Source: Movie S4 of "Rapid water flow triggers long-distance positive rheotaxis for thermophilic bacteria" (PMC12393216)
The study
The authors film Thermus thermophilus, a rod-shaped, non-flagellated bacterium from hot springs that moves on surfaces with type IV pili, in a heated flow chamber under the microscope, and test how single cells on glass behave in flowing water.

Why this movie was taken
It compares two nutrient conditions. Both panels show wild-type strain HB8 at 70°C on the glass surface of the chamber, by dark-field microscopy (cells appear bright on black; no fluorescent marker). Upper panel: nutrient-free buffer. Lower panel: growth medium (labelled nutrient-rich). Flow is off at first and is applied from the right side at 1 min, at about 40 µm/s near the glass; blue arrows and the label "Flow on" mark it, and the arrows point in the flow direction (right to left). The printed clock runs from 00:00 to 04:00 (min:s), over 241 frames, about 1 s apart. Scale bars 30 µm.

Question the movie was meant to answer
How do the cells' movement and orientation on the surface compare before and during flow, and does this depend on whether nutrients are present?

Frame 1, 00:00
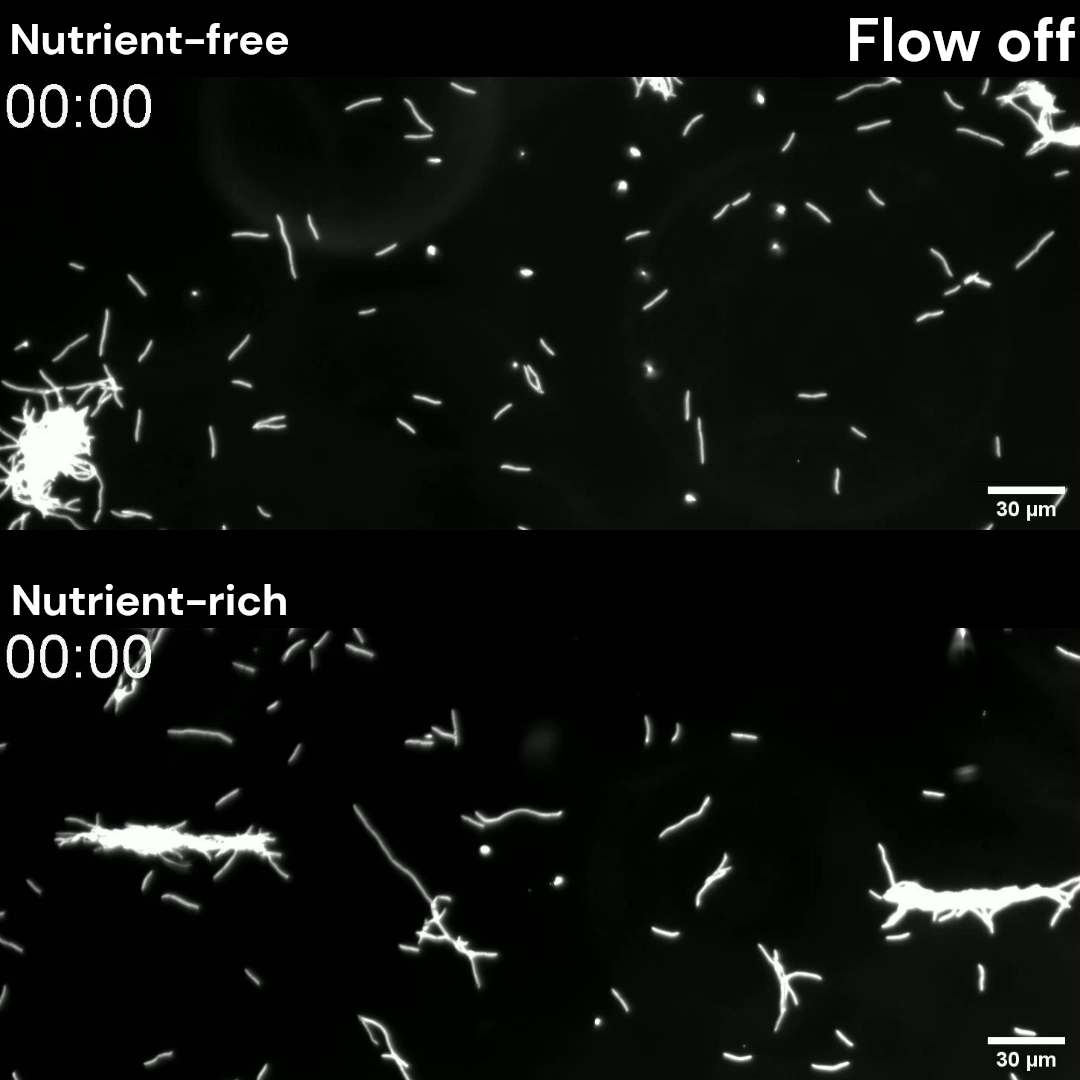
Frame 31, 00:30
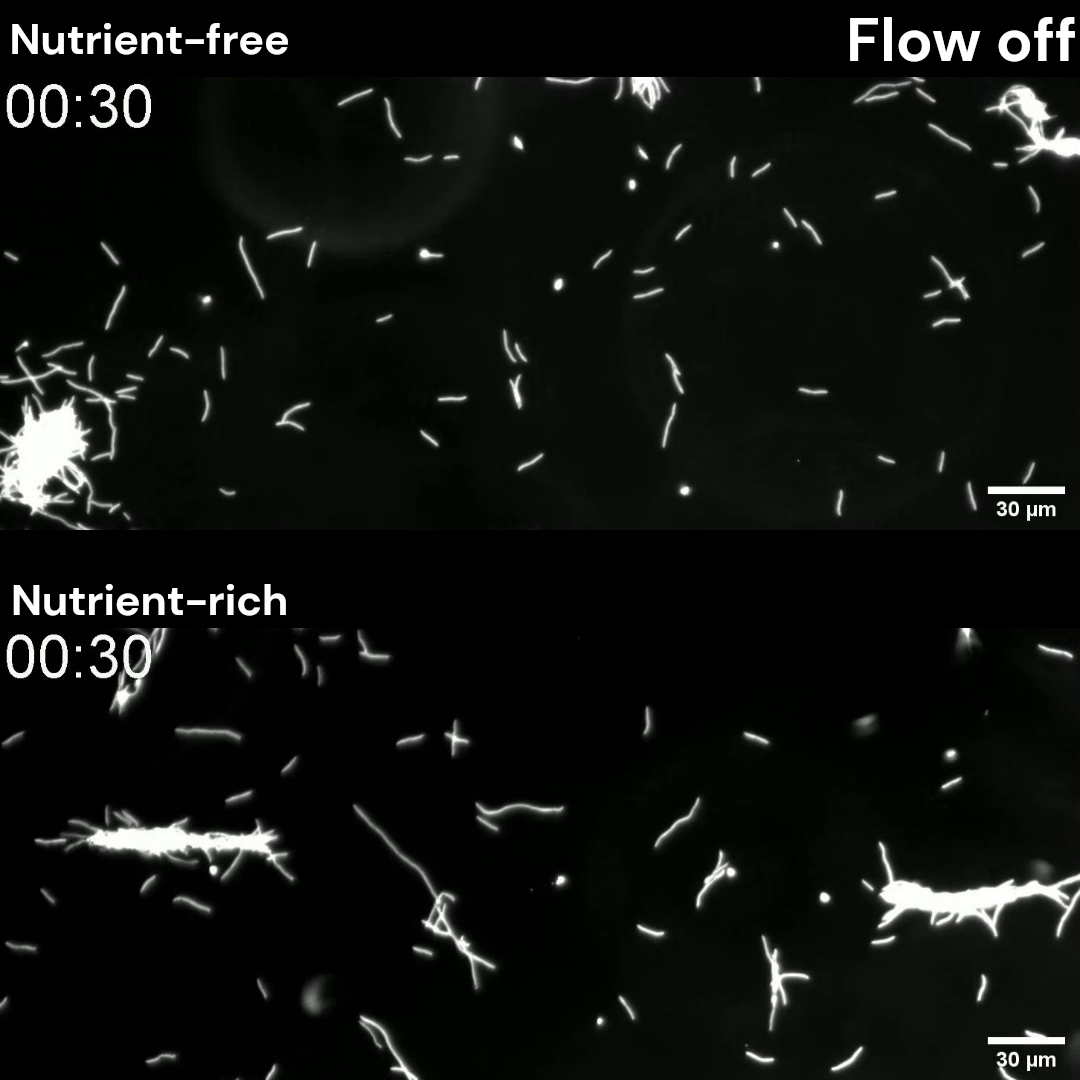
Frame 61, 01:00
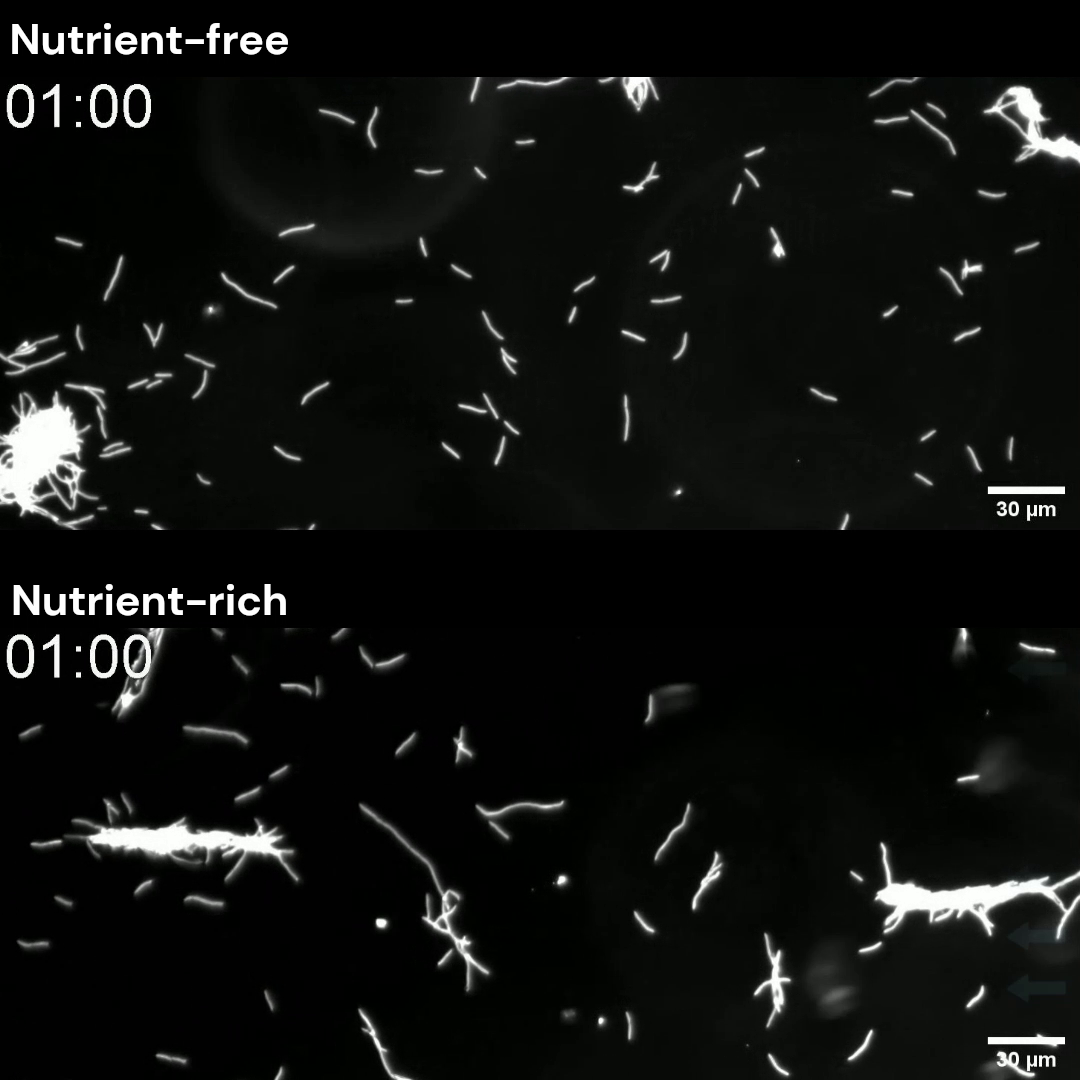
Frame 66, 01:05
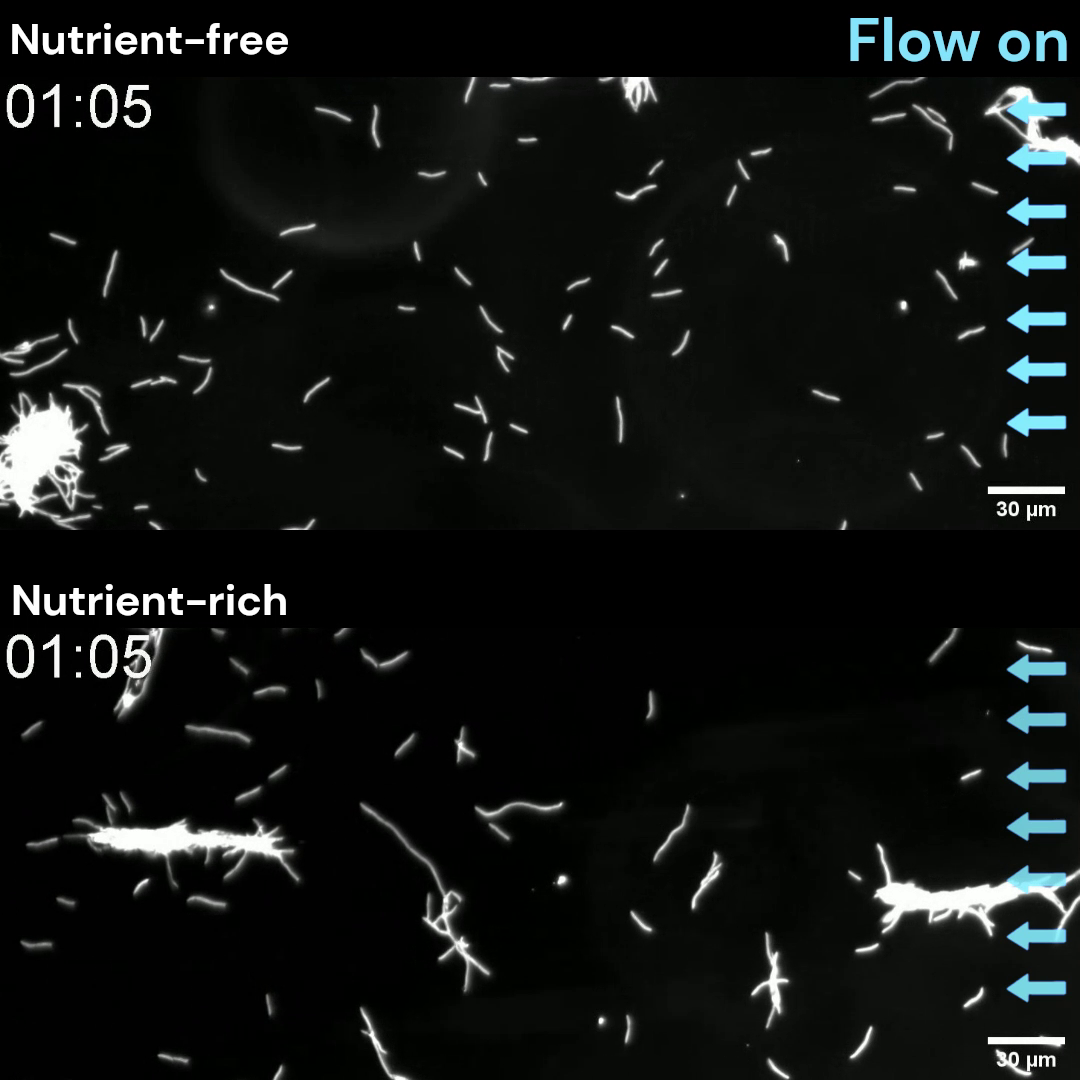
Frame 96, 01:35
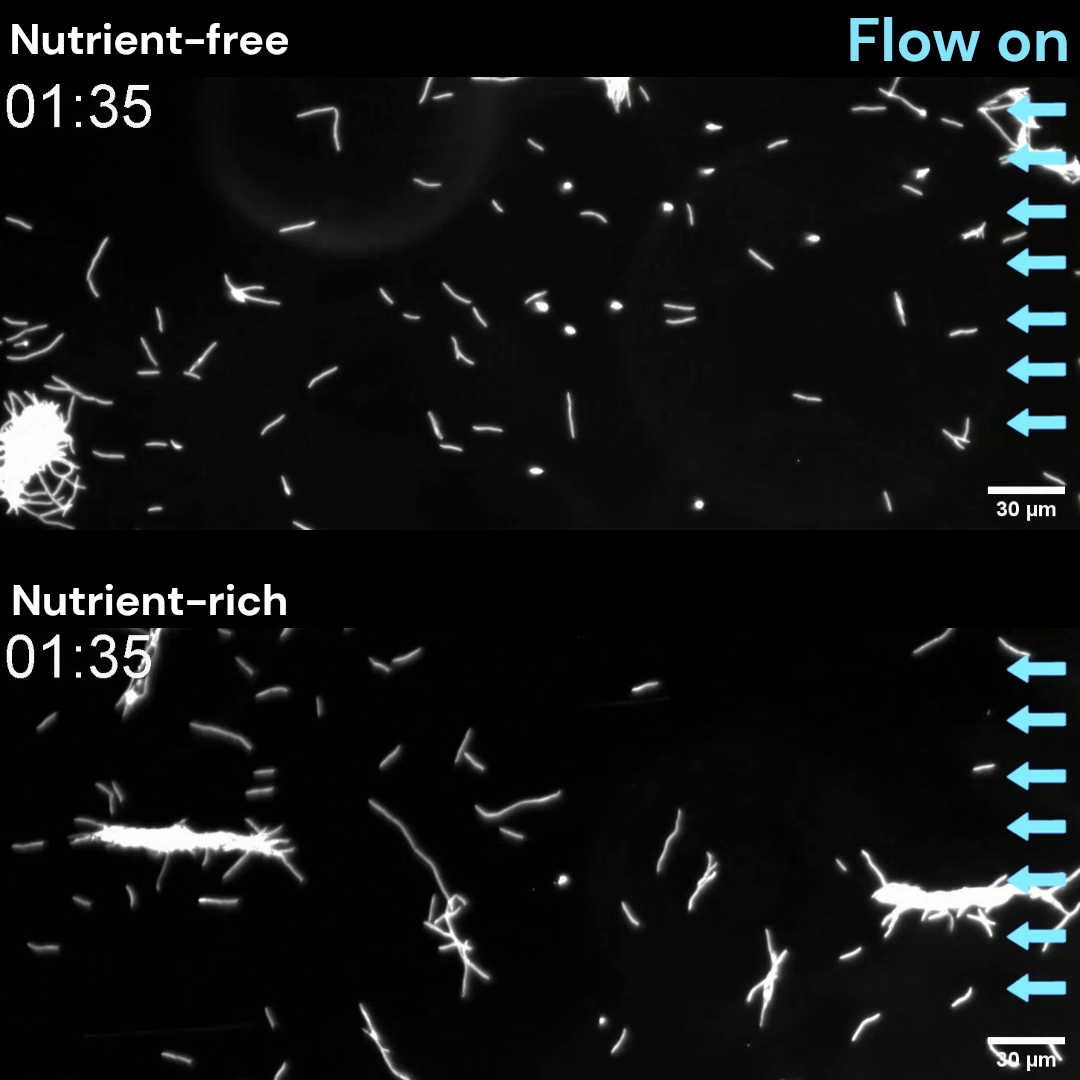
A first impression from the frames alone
Side-on rods travel broadside at about 0.5 µm/s with flow off and with flow on. Seen: the first rod moves broadside about 29 µm in the 60 s before flow (about 0.5 µm/s), then about 7 µm in the 14 s after onset, essentially the same rate. The second moves broadside about 95 µm in 3 min under flow, again about 0.5 µm/s. Another rod moved side-on at about 0.7 µm/s for some 40 s before flow, while other side-on rods nearby did not shift along the flow axis. Inference: passive dragging should accelerate sharply when flow starts, and liquid creep should move neighbours alike, so the notes' drag explanation is weakened. Pili at both poles may walk the cell sideways, with the speed set by the motors. Established: perpendicular travel driven by pili at both poles is known in a rod-shaped cyanobacterium. The shared downstream direction before flow remains unexplained.

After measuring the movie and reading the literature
Side-on Thermus rods move downstream, aligned rods barely
In flowing water, flat-lying bacterial rods that lie across the current slide sideways downstream at about 0.4 to 0.5 micrometres per second while rods lying along it move little; side-on rods already creep the same way before the flow is labelled on, and how much the flow itself speeds them up is not settled.

The decisive tests, tracer beads in the same chamber, several flow speeds and pilus-less rods, cannot be run on these movies, so the cause remains untested.

What is seen: two long rods travel broadside downstream for minutes, much as the first reader wrote. Rod 1 covers 29 um in the minute before flow, 0.48 um/s, and averages 0.68 um/s in the 100 s after onset. Rod 2 covers about 98 um in three minutes by eye.

Over the whole panel, angle matters. During flow, side-on rods move downstream at 0.44 um/s (19 tracks) and aligned rods at 0.06 (46 tracks). The wide view of the same recording gives 0.47 (52 tracks) and 0.06 (141 tracks). Before flow, side-on rods already creep downstream at 0.16 um/s (16 tracks) while aligned rods average zero. A sliding image would carry all angles alike, so drift cannot be the whole story, although clusters do slide downstream.

Does flow change the speed? The raw mean of side-on rods rises in both views. But the rise is gradual, the first minute of flow overlaps the pre-flow interval, and cells outside the S4 crop overlap too (7 and 17 tracks). Measured against aligned rods, the increase is about 1.6- to 1.7-fold and only suggestive. The claim of unchanged speed is therefore doubtful rather than refuted: 13 of 15 rods followed across onset shifted downstream, but only rod 1 was side-on throughout.

I favour pili that release and re-attach while drag, larger on a broadside rod, biases the outcome. The downstream motion before onset may be residual liquid creep: in the nutrient-rich panel, 3 of 3 floating bodies followed by hand moved downstream during "Flow off", at roughly 9 to 29 um/s. This was not shown in the nutrient-free chamber, and vertical cells there did not go upstream before onset. Two-pole walking, memory of the wash and a contribution from drift stay open.

The only independent wild-type field, Movie S5, is mixed: before flow 1 of 2 side-on rods moved downstream, and an oblique rod kept the same speed through onset. Retraction mutants stay put by eye, but I saw no clear side-on rod among them.

The paper reports mean downstream motion of horizontal cells and plots angle and displacement separately. The nearest papers are light-steered broadside motion in a cyanobacterium and a model of advected twitching rods. What is left as new is the dependence on angle, in one recording.

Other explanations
1) Two-pole sideways walking at motor-set speed, independent of flow (about 0.15). For: no step at onset, suggestive-only speed-up, unchanged S5 oblique rod; pili and retraction reported at both poles. Against: it does not predict a single direction, and raw side-on speed is higher under flow.
2) Polarity left from the wash at 1 ul/s just before filming (about 0.12). For: Methods; rare reversals. Against: the bias does not decay in 60 s (-0.146, -0.179, -0.164 um/s), and aligned rods show none.
3) Image or stage drift (about 0.1; likely contributes to raw speeds and to part of the apparent speed-up). For: clusters slide downstream, faster late in the movie. Against as sole cause: it cannot depend on rod angle, and aligned rods average near zero.
4) Chance or selection of fast rods (about 0.08). The named rods are among the fastest; the population bias survives without rod 1, but all its statistics come from one recording and S5 is mixed.

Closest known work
PMC12393216 (opened; source): downstream motion of horizontal cells as a mean; not by angle, and no pre-flow bias described in the parts read.
PMC9090330 (opened): nearest for broadside motion. Thermosynechococcus vulcanus moves perpendicular to its long axis with pili at both poles, steered by light; different organism and cue, no flow.
PMC6787227 (opened): nearest for mechanism. A twitching model in which a cell not rotated by weak flow twitches and is passively advected downstream; no measured broadside transport in the passages read.
PMC12024867 (opened by keyword): no match.
Left as new: in one Thermus recording, downstream velocity of flat-lying rods depends on their angle to the flow.

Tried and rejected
No repeated frames in the panel. Drift as sole cause rejected, but not as a contributor. One-rod effect rejected. Decay of wash memory not seen. Automated floater tracking failed, so creep speeds are hand-read. Withdrawn from my first version: a firm two- to threefold speed-up, "non-overlapping intervals" as a general statement, and the mutants as evidence that broadside transport needs retraction. Aligned rods' own sideways motion before flow is small but in S4 just excludes zero (vy +0.049 [0.003,0.101]; S2 +0.007 [-0.040,0.050]). S2 oblique rods show no clear pre-flow bias (-0.066 [-0.180,0.066]). Length effect weak (r = -0.21).

